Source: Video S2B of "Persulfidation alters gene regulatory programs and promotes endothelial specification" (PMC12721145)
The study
The authors differentiate human induced pluripotent stem cells (iPSCs) towards mesoderm with CHIR99021, add the sulfide donor Na2S3, and examine protein persulfidation, transcription and cell fate.

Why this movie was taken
It is part of the live cell-cycle monitoring of mesodermal cells carrying the lentiviral FUCCI reporters mCherry-hCdt1 (red, normally marks G1) and mAG-hGeminin (green, normally marks S/G2/M); yellow is overlap of the two. Colours are overlaid on a grey transmitted-light image. Cells were treated with 0-10 µmol/L Na2S3 for up to 48 h; this is probably a donor-treated well, with S2A the solvent control, but neither treatment nor dose is labelled. Single panel, IncuCyte; clock from 0 to 2 days; methods state one image every 4 h. Scale bar 400 µm; field 1.75 x 1.29 mm.

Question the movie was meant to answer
How do cell number and the proportions of red and green cells behave over two days under this condition?

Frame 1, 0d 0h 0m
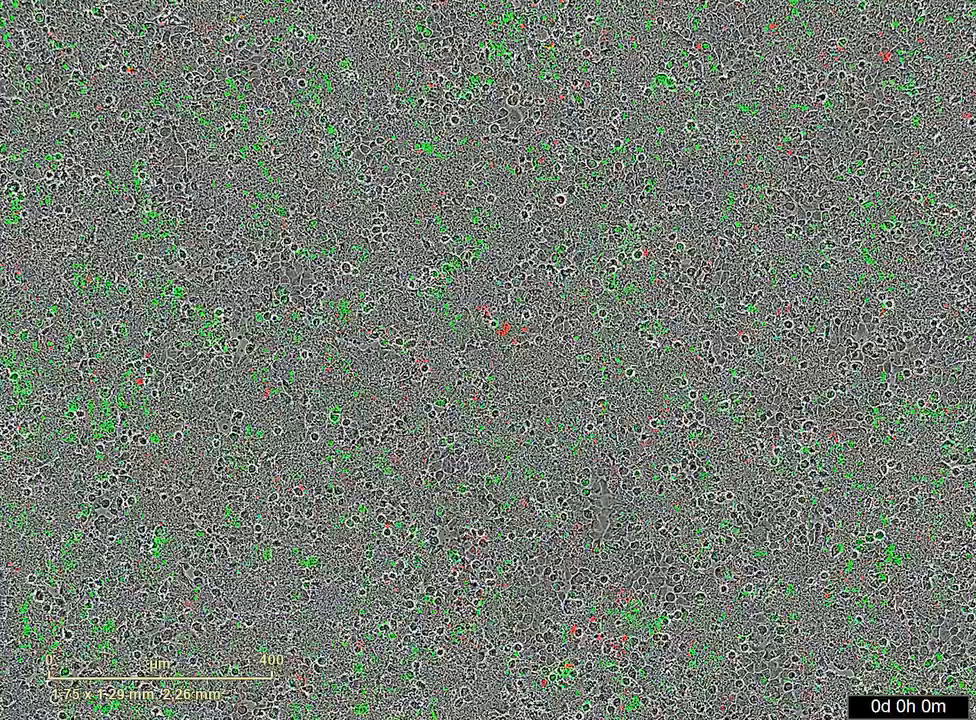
These are human iPSC-derived cells being steered into mesoderm by CHIR99021, which inhibits GSK3 and so stabilises β-catenin and drives primitive-streak-like genes. Their FUCCI reporters follow two ubiquitin ligases. APC/C-Cdh1 destroys mAG-hGeminin from late mitosis through G1, while SCF-Skp2 destroys mCherry-hCdt1 once S phase begins, so each cell's signal reports which ligase is active. The experiment asks whether sulfane sulfur from Na2S3, which can persulfidate protein cysteines, changes how these cells grow and cycle; this well is probably treated, but that is not labelled.

At the start the cells already form a nearly confluent sheet, with only small bare gaps between them. Geminin-positive cells, scattered singly and in small clusters, clearly outnumber the sparse Cdt1-positive ones, which suggests a population still cycling with little time in G1. That fits the short G1 known from pluripotent cells and their early derivatives. Many cells carry neither signal clearly. They may be in early G1, when both reporters are low, or express the lentiviral reporters weakly or not at all, so the labelled cells are only a sample. The many rounded, sharply rimmed cells could be in mitosis, loosely attached or dying; one frame cannot separate these.

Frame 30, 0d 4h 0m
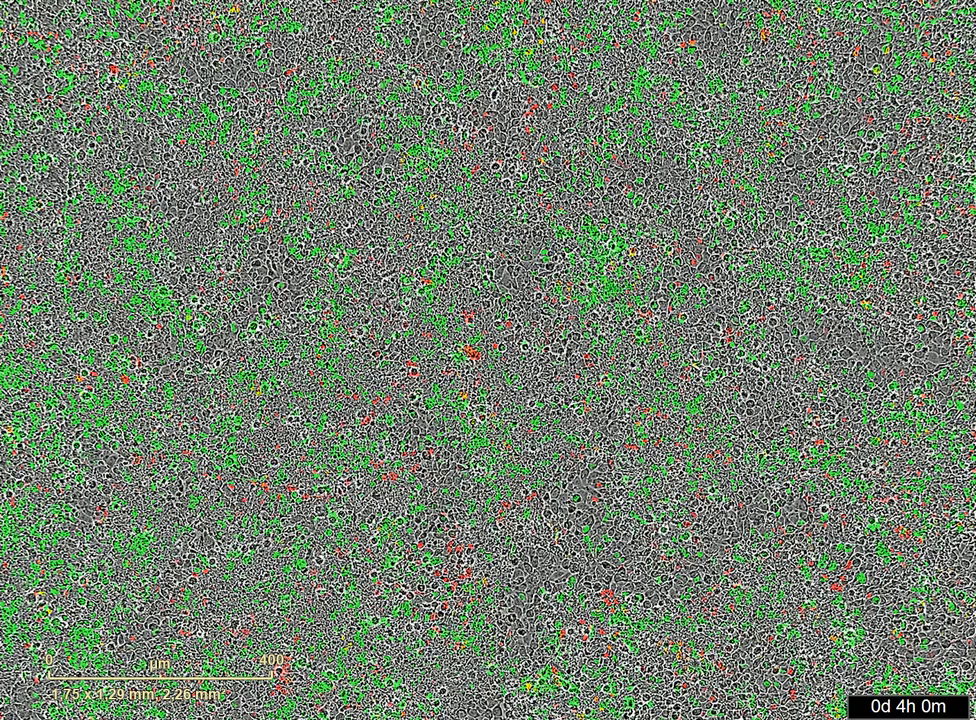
Far more cells now carry a detectable reporter: Geminin-positive cells have multiplied several-fold into broad patches, and Cdt1-positive cells have also become clearly more common. Four hours is too short for division alone to do this, since even fast pluripotent-type cells need most of a day to double. A simple shift from G1 into S phase should raise Geminin at the expense of Cdt1, yet both rose. More likely, cells already present crossed the detection threshold, perhaps as protein synthesis recovered after the medium change and handling, with some cells also advancing into S phase. Better focus could contribute, so the first frame probably undercounted labelled cells.

Geminin still dominates, which supports an actively cycling population. A few cells now show both reporters, as expected near G1/S, when Geminin builds up before Cdt1 is gone, although overlapping neighbours could look alike. The sheet looks more tightly packed, with fewer conspicuous rounded cells; some probably respread, finished mitosis or detached. No donor effect can be inferred yet.

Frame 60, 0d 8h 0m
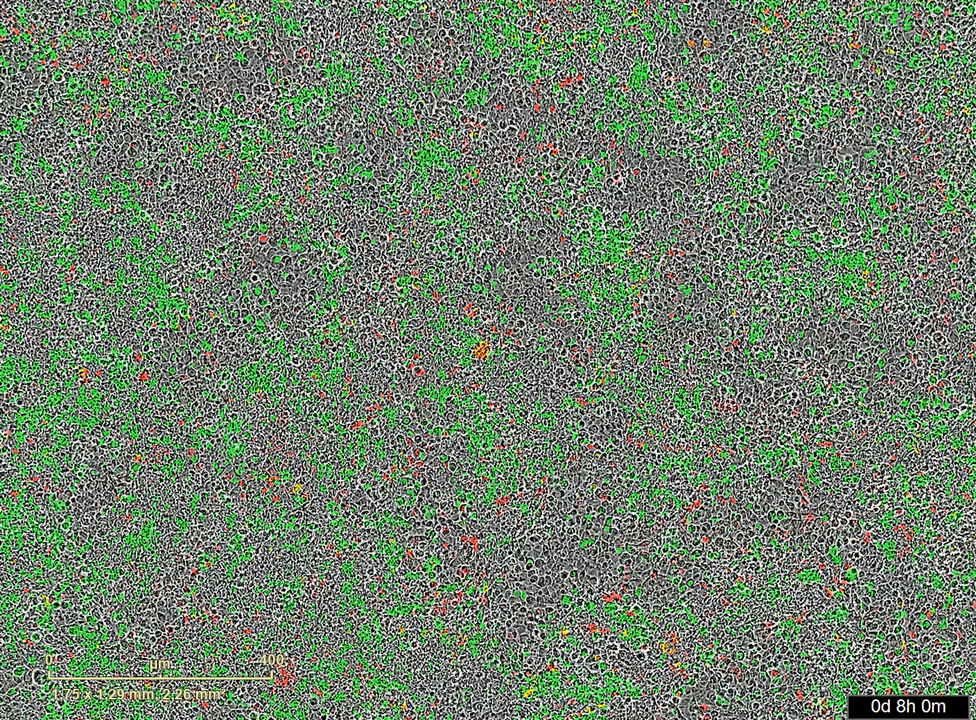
The population keeps cycling and fills in its sheet, but reporter gain has slowed sharply. Geminin-positive cells rise only modestly, mostly within or beside patches that were already positive, while Cdt1-positive cells stay sparse and keep roughly their 4 h abundance. The slowdown fits the earlier idea that the first jump was largely cells crossing the detection threshold. The smaller rise since then could combine S-phase entry, continued Geminin build-up through S/G2 and some division, which 4 h images cannot separate.

Geminin patches largely hold their place while neighbouring areas stay dark, which probably reflects related cells sharing reporter expression, so dark areas need not be arrested. Flat, thinly covered areas now hold more distinct cell outlines and the bare gaps have shrunk, through spreading, crowding or division. One compact Cdt1-rich clump has gained Geminin overlap, as expected at G1/S, though piled-up or dying cells could look similar. Nothing suggests G1 arrest or widespread loss so far.

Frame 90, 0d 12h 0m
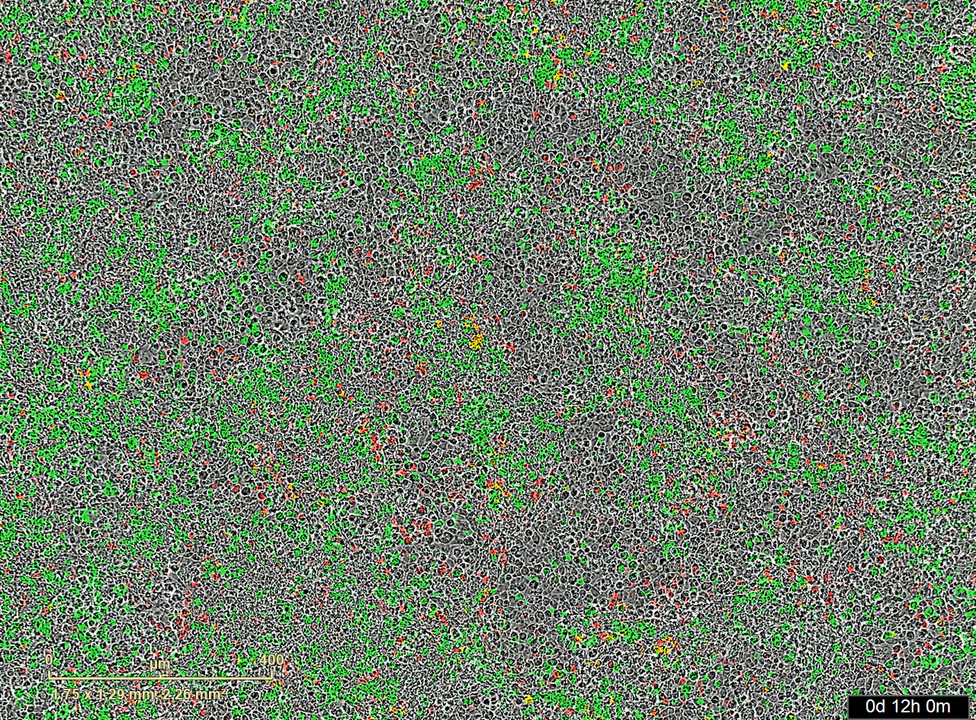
The population appears to have reached a near-steady balance. Geminin-positive cells still dominate and are about as abundant as at 8 h, while Cdt1-positive cells remain a scattered minority. Cells entering S phase are therefore probably offset by cells degrading Geminin as they leave mitosis, without a net shift towards G1. The plateau also supports the idea that the first jump was mostly reporter becoming detectable.

Growth shows better in the sheet itself: several flat, thinly covered areas now hold close-packed, polygonal cells, many without reporter. Division probably contributes, alongside spreading and crowding by neighbours.

The compact double-positive clump is still double-positive four hours later. A G1/S transition is normally brief, so this weakens my earlier reading and makes overlapping, piled-up or dying cells more likely. Another small cluster has become more clearly Cdt1-positive, perhaps related cells in G1 together, but this is local. Widespread loss or arrest is still not evident.

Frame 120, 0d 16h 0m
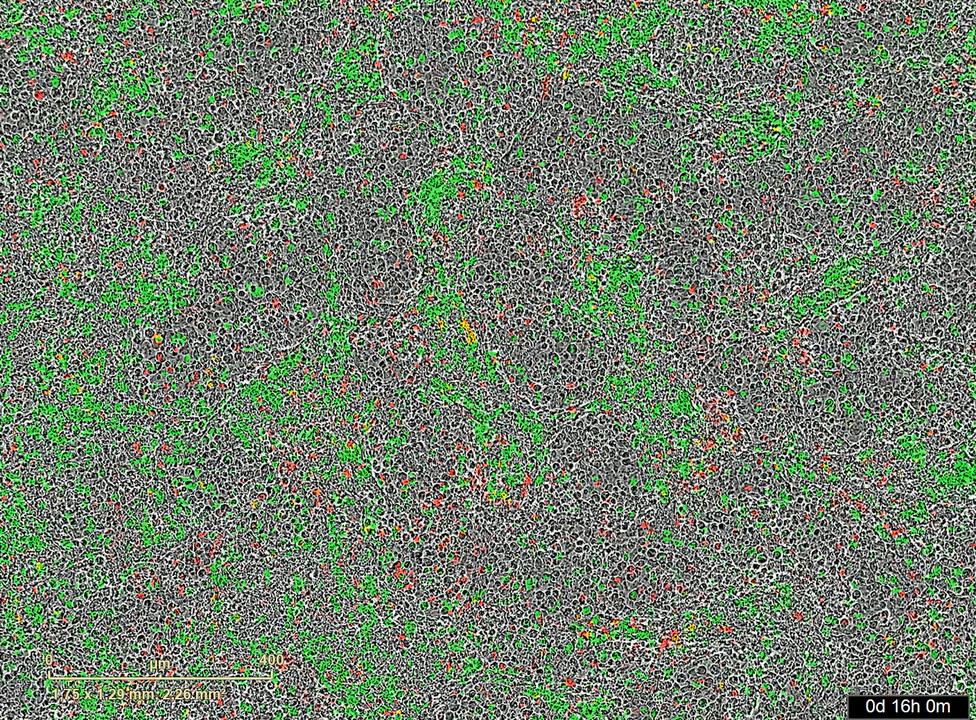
The sheet is now reorganising mechanically, whereas until now its patches mostly held their place. Geminin-positive patches that were broad and loose at 12 h have drawn into narrower, denser bands, some lying along newly visible curved ridges. Between them, rounded territories of close-packed, mostly unlabelled cells have become more distinct. Growth in a confluent sheet probably builds compression that local contraction or buckling relieves; mesodermal cells loosening their junctions and migrating could also contribute, but 4 h images cannot separate these.

Geminin-positive area falls modestly, while Cdt1-positive cells stay a scattered minority without a matching rise. Crowding of the same cells into less area could explain much of this, along with some mitotic exit into the dim early-G1 state, so it is not evidence of G1 arrest.

The double-positive clump persists and has elongated, apparently deforming with its neighbours. It is therefore probably attached to the sheet rather than loose dead cells, although overlapping layers remain possible.

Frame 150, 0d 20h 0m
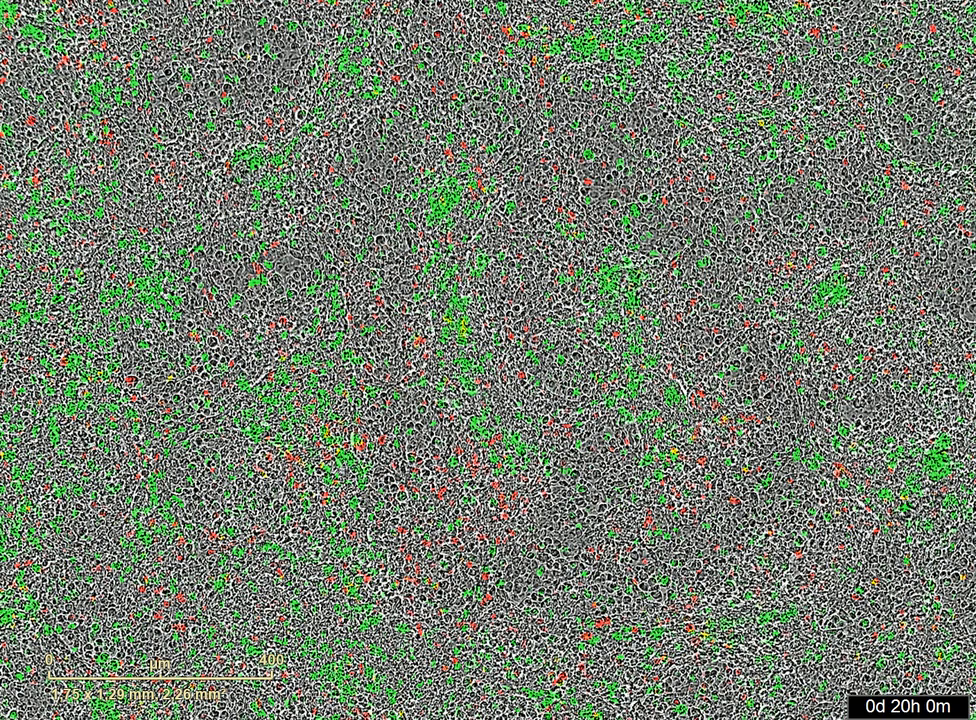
The labelled population is now thinning out and mixing with unlabelled neighbours. Geminin-positive area falls again, and several of the dense bands seen at 16 h have loosened into small groups and single cells. This weakens my suggestion that crowding explained the decline, because the patches are dispersing while signal falls. Cells leaving mitosis and degrading Geminin probably contribute. Cdt1-positive cells remain a minority, perhaps slightly more frequent locally, so there is no clear build-up in G1. Reporter silencing, or weaker signal from a thicker or less sharply focused sheet, could also lower Geminin.

The curved ridges are less distinct, and finely textured, tightly packed cells now encroach on the rounded territories, so the 16 h folds were partly transient. Cell rearrangement, with some division, probably relaxed them; migration is plausible for mesodermal cells but not resolved here.

The persistent double-positive clump has spread and become mainly Geminin-positive, consistent with late Cdt1 loss in S phase or with overlapping cells separating.

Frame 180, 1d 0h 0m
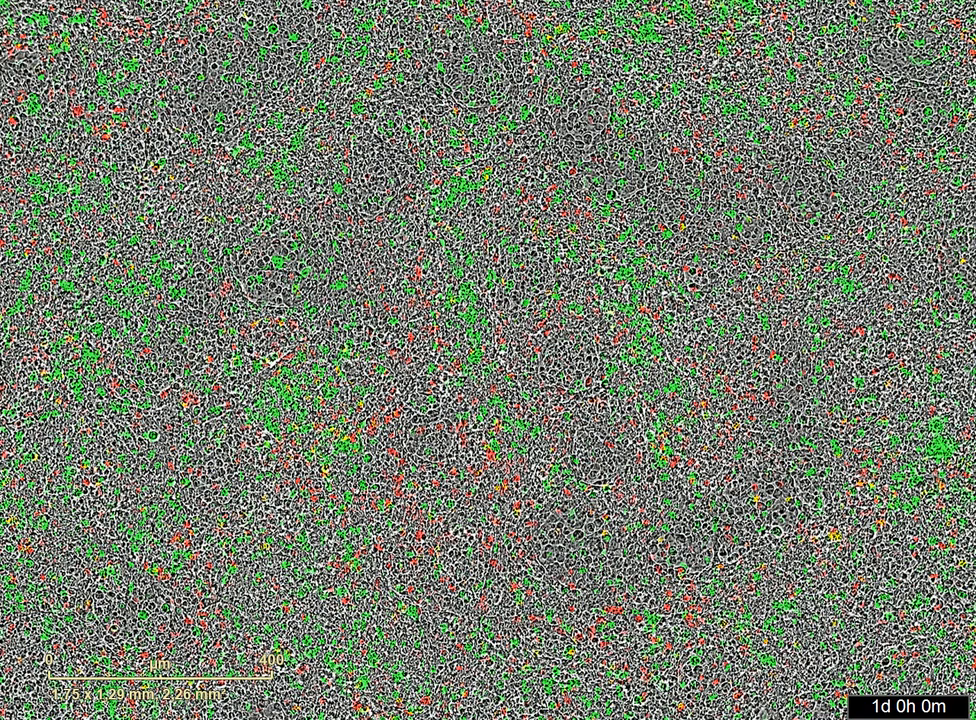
The reporter balance steps modestly towards Cdt1, while the sheet keeps filling. Cdt1-positive area rises by about a third in four hours, and double-positive cells roughly double and now lie scattered through the field rather than mainly in one clump. Geminin-positive cells remain the majority, at roughly their 20 h abundance but more dispersed. Some cells that left mitosis have probably accumulated Cdt1, and the double-positive ones may be starting S phase. A longer G1 is known as pluripotent cells differentiate, although BMP4-driven mesoderm needed 48 h to show it (PMC5720591), and crowding can also extend it. However, Cdt1 steps up at this same image in all three companion wells, iPSC and mesodermal, and every field is displaced as if the plate had been moved. A handling or imaging effect shared by the wells, perhaps a medium change, therefore probably contributes, and the step cannot be assigned to the donor.

Finely textured, crowded cells have further narrowed the rounded territories, which fits continued division and rearrangement. The once double-positive clump is now almost entirely Geminin-positive, so late Cdt1 loss remains plausible, though separation of overlapping cells is not excluded.

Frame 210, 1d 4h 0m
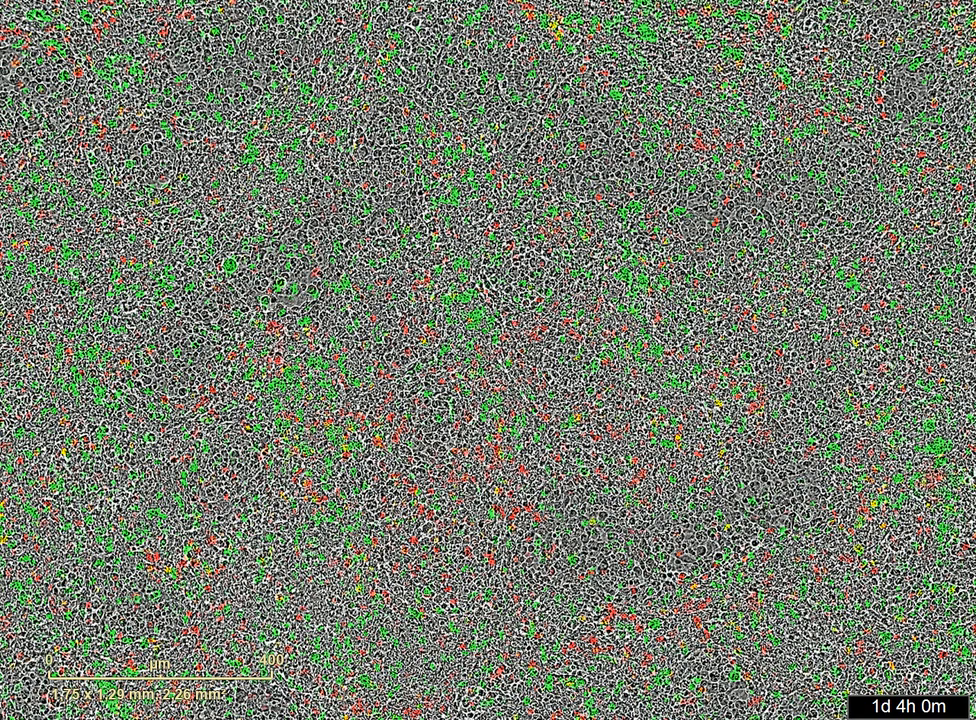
The population continues to cycle while its labelled cells become more dispersed. Geminin-positive cells are slightly sparser, and the dense central band and the patch on the left have loosened further into small groups. Cdt1-positive cells hold at roughly their 24 h abundance, and some local groups have faded while others appeared elsewhere. The G1-ward shift therefore persists without clearly growing. Cells leaving mitosis and degrading Geminin are probably roughly matched by others entering S phase; reporter dimming or a thicker sheet could explain the small Geminin loss. Scattered double-positive cells remain, consistent with continuing G1/S passage, though overlap is still possible.

The sheet also keeps rearranging. Some rounded territories have shifted or lost their curved borders, while distinctly outlined cells now occupy areas that looked finely textured at 24 h. This corrects my reading of steady encroachment: the texture probably also reflects local sheet height, cell shape and focus, so it is a poor measure of division. Widespread detachment is not evident.

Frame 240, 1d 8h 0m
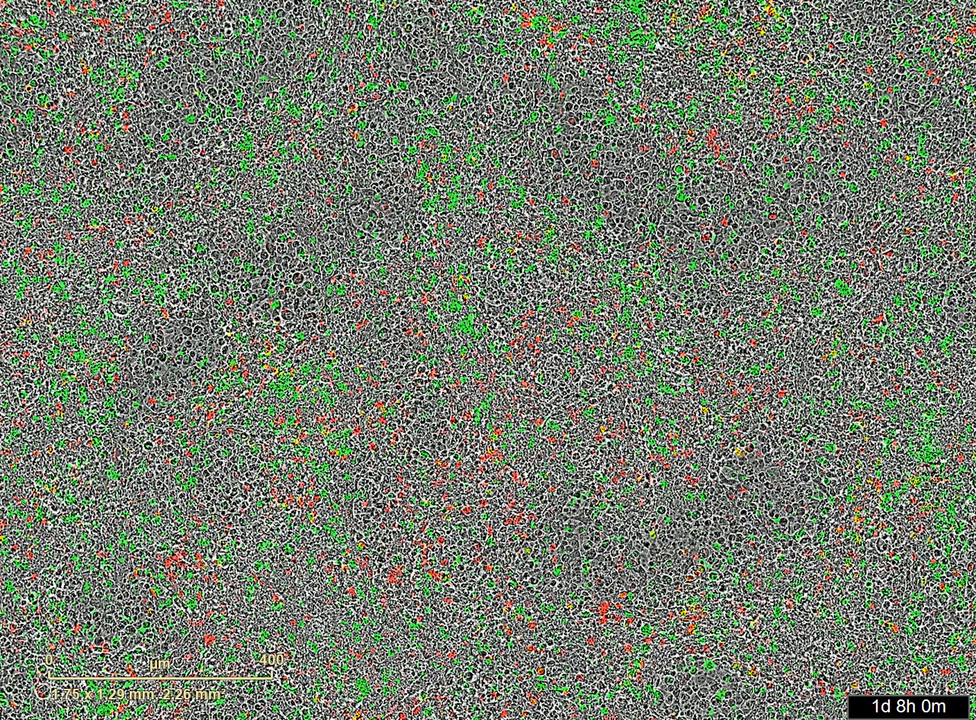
The labelled population stays near balance: Geminin-positive cells remain the majority at about their 28 h abundance or slightly below, and Cdt1-positive cells hold their share, with no progressive build-up in G1. Because local groups of both kinds have changed shape or position, this steadiness probably reflects turnover, with S-phase entry roughly offsetting mitotic exit, rather than cells parked in one phase. At 4 h spacing, however, individual cells cannot be followed to prove it.

The clearer change is in tissue architecture. In the upper centre-right, the curved borders seen at 28 h have largely gone, and a broader area of distinctly outlined, rounded or polygonal cells with few labels has replaced them, while the Geminin-positive patch below it has broken into smaller groups. Cells have probably rearranged or flattened there, though a local change in sheet height or focus could also reveal the outlines. Neither widespread detachment nor bare gaps appear, so the sheet remains intact.

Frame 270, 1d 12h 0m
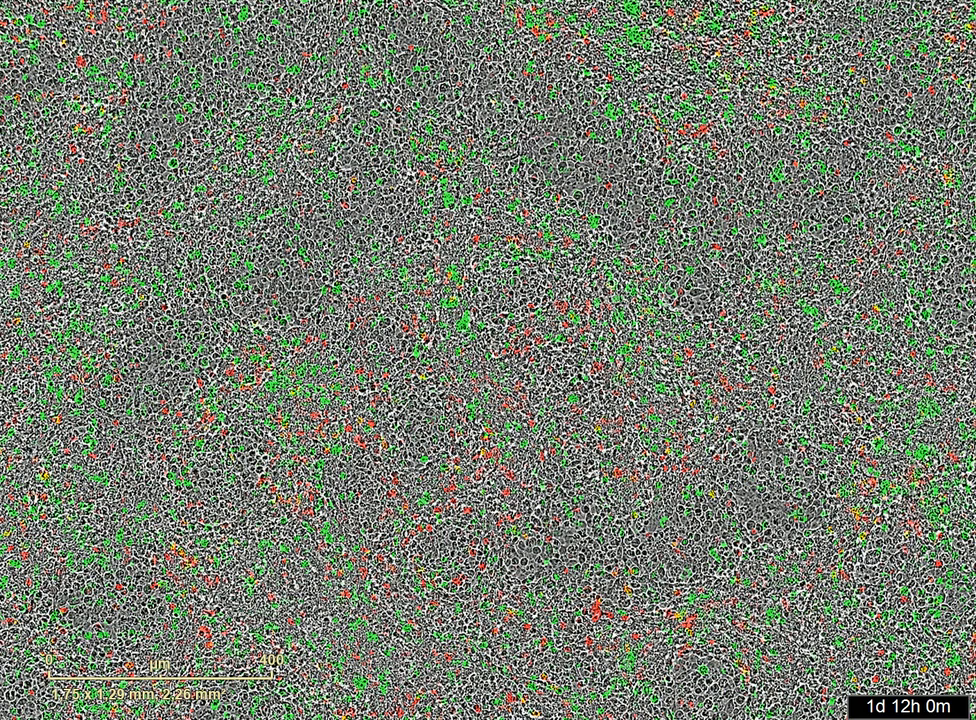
The sheet is still remodelling, but labelled cells now begin to hold their places, and the population stays close to balance. Geminin-positive cells are slightly sparser but remain the majority, and Cdt1-positive cells keep their abundance without a matching rise. Mitotic exit into dim early G1 could explain part of the Geminin loss, as could fading reporter expression. Nearly two-fifths of Cdt1-positive cells or groups are again Cdt1-positive at the same spot, against about a quarter over the previous four hours and a seventh expected by chance. A compact cluster near the lower edge is one example. This fits slower cell movement and a G1 lasting several hours, though turnover among neighbours could mimic it.

Distinctly outlined, mostly unlabelled cells now occupy more of the sheet, while many labelled cells lie in finely textured bands between them. In the upper right, labelled cells and their neighbours have become drawn into streaks, probably because local tension or compression is aligning or folding the layer. Such folds would stack more labelled cells per area, so label density need not mean faster cycling there. No clear bare gaps open, so net loss by detachment is not apparent.

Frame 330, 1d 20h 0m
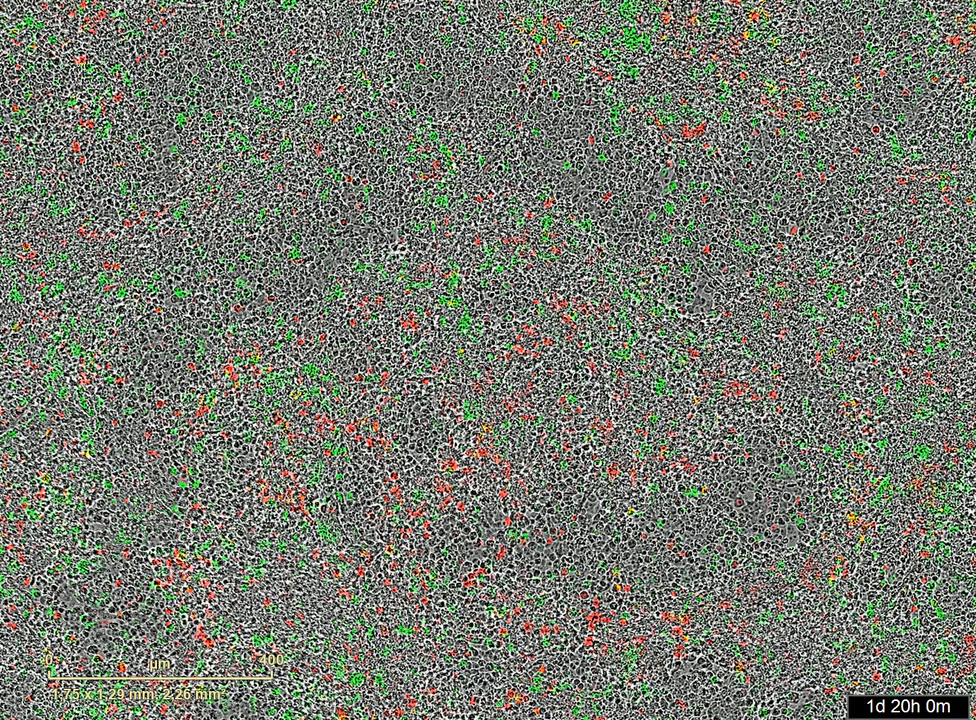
The sheet is settling into place as its Geminin signal drops by nearly half over these eight hours, while Cdt1 barely changes. Cdt1-positive cells and clusters in the lower centre and left can be recognised in both the 36 h and 44 h images, so movement has slowed, probably through crowding, and these cells have probably stayed in G1 for many hours. G1 lasts only 2-3 h in human embryonic stem cells (PMC5720591), so this is a much longer G1 or cell-cycle exit.

Cdt1 now forms about two-fifths of the labelled area, up from a quarter, and locally matches or exceeds Geminin, but mostly because Geminin falls. Few Geminin-positive spots become Cdt1-positive, no more than chance predicts, so wholesale passage through mitosis into a Cdt1-positive G1 does not explain the loss. The remaining Geminin is also dimmer while Cdt1 brightness holds, which favours reporter fading, with some cells perhaps waiting in dim early G1.

Tension lines across the lower right at 40 h have relaxed by 44 h, so these folds are again transient. Small smooth patches appear between some outlined cells. They may be very flat cells or minor gaps, but the sheet stays largely continuous.

